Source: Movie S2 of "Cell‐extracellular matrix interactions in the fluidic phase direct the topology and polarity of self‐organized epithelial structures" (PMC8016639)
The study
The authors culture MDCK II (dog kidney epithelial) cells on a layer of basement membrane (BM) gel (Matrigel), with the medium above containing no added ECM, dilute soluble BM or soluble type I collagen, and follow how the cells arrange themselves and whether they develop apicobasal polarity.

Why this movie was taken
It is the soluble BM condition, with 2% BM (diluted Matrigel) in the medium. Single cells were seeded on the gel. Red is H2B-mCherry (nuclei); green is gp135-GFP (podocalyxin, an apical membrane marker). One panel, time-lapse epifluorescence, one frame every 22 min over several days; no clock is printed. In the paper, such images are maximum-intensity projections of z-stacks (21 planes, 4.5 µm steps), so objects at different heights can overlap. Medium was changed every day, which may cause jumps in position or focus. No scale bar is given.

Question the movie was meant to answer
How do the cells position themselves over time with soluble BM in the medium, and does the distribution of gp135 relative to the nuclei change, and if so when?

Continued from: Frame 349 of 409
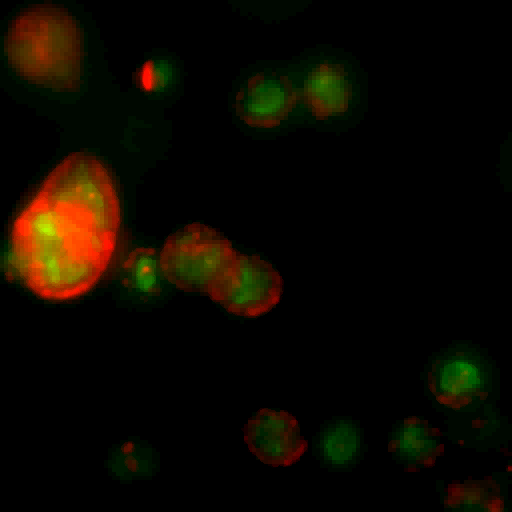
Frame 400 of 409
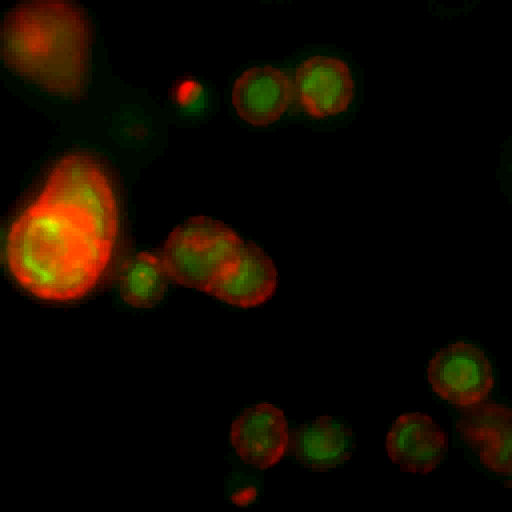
Inward polarity is now close to general among the larger clusters, and the fused mass has reorganised most. Within about 6 to 10 of these 19 hours, separate gp135 patches in its lower lobe became a curved outline around a gp135-poor centre, which then persisted. Its apical sites have probably joined around a lumen there, although fluid is not resolved. The upper lobe keeps its own gp135 seam beyond a band of nuclei, suggesting two apical compartments.

The right-edge cluster appears to close its nuclear ring around gp135, but this is not an event in the tissue: the ring fills within a single 22 min frame, opens again and refills several times, always together with a nuclear brightening across the population. The cluster was therefore probably enclosed already, and the same applies to the fuller rings in the right-hand pair's right member and the mini-cyst. The touching clusters still keep separate domains.

The smallest groups remain different. Beside the upper-left assembly, the bright nuclei turned and travelled toward the right-hand pair with gp135 staying opposite them, so the group rotated without inverting. The two-nucleus group crossed steadily to a bottom cluster, touched it, then slipped past without fusing; probable crawling alone does not secure integration.

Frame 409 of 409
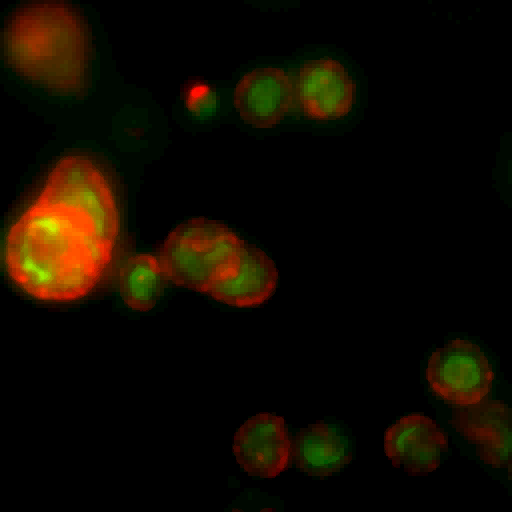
The larger clusters end the movie, after about six days, as separate inward-polarised, cyst-like structures that hold steady over these last 3.3 hours. The right-hand pair, the right-edge cluster and the touching clusters keep gp135 inside their nuclear rings, and neighbours in contact still have separate apical domains. In the fused mass, the lower lobe keeps its gp135 outline and the upper lobe its own seam, supporting two apical compartments, though fluid remains unresolved. A brief dimming and speckling of nuclei across many clusters reverses, so it probably reflects focus or exposure.

The smallest groups still travel. The bright-nucleus group edges toward the right-hand pair with gp135 opposite its nuclei, so it has not inverted. The two-nucleus group leaves the field; the cluster it had passed shifts the same way, perhaps dragged through shared gel.

Overall, internal gp135 became common around 48 to 60 hours, after early clustering, then spread asynchronously. This fits soluble BM supplying a basal cue around the clusters, although this movie lacks the no-BM comparison.

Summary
MDCK cells use adhesion to neighbours and matrix cues to decide which surface becomes apical. Here, scattered single cells divided and joined neighbours into small clusters by about 15 h, often with gp135 (podocalyxin) toward the outside. From about 21 to 48 h whole clusters moved, fused, stretched and broke apart, probably through crawling, cadherin adhesion and traction on the gel. gp135 was mixed at first, then became a central core ringed by nuclei in several clusters by about 60 h. Integrin signalling from BM around the cluster probably drives this inversion, as β1-integrin does in Matrigel-embedded MDCK doublets [PMC11609601]. Over the following days these clusters rounded up, ordered their nuclei and broadened their apical domains, while small groups kept travelling and turning. The largest fused mass reorganised last: separate gp135 patches became an outline around a gp135-poor centre by roughly 134 to 138 h. At 150 h most larger clusters were separate, cyst-like and inward-polarised. Fluid-filled lumens were not resolved.

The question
With soluble BM, the cells gathered into local clusters that fused early and then remained mostly as discrete, rounded structures; they did not form one continuous network or sheet. gp135 did change, from variable, often outer-facing patches (frames 1 and 42) to internal cores ringed by nuclei. Inner sites were appearing by frame 81 (29 h). The clearest switch came between frames 132 and 166 (48 to 60 h), and it spread asynchronously afterwards. Frames 167, 253 and 409 show the result best. The movie answers the positioning and inversion clearly, but the timing only partly, because of height overlap, refocusing and field jumps. Recorded gp135 falls by more than half in one frame at 85 h, and nuclear signal switches between levels, so late brightness changes and apparent ring closures are not biological events. Alone, it cannot show that soluble BM caused the switch. In the paper's movie without ECM in the medium, many groups still carry gp135 at their outer edge at 55 to 60 h, and cells merge into long strands with inner gp135 streaks by about 77 h, so soluble BM appears to favour discrete lobules with early, central apical sites.

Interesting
1. Several small groups kept gp135 outside or off-centre while they tumbled, and the bright-nucleus group still did so at 150 h. Cell number alone is an unlikely reason, because fully embedded MDCK doublets can already move gp135 to their contact [PMC11609601]; poor matrix coverage or anchorage may matter more. Moderately sure of the pattern, unsure of the cause. Test: seed defined cell numbers on and within gel, then image confocally with integrin β1 blocked or activated.

2. Early clusters fused, yet two polarised clusters stayed in contact from about 80 h with separate gp135 domains. Inverted cysts may present basal surfaces that resist fusion; the paper's laminin reconstruction shows laminin condensed along the sides of lobules. Fairly sure of the separation, speculative about the mechanism. Test: stain laminin and E-cadherin at the contact, and pair cysts before and after inversion.

3. The fused mass joined several apical patches into one lumen-like outline, but kept a second seam beyond a band of nuclei. Fusion may leave multiple apical sites that later merge only where cells rearrange. Moderately sure. Test: confocal sectioning with ZO-1 and a fluid tracer, with or without ROCK inhibition.

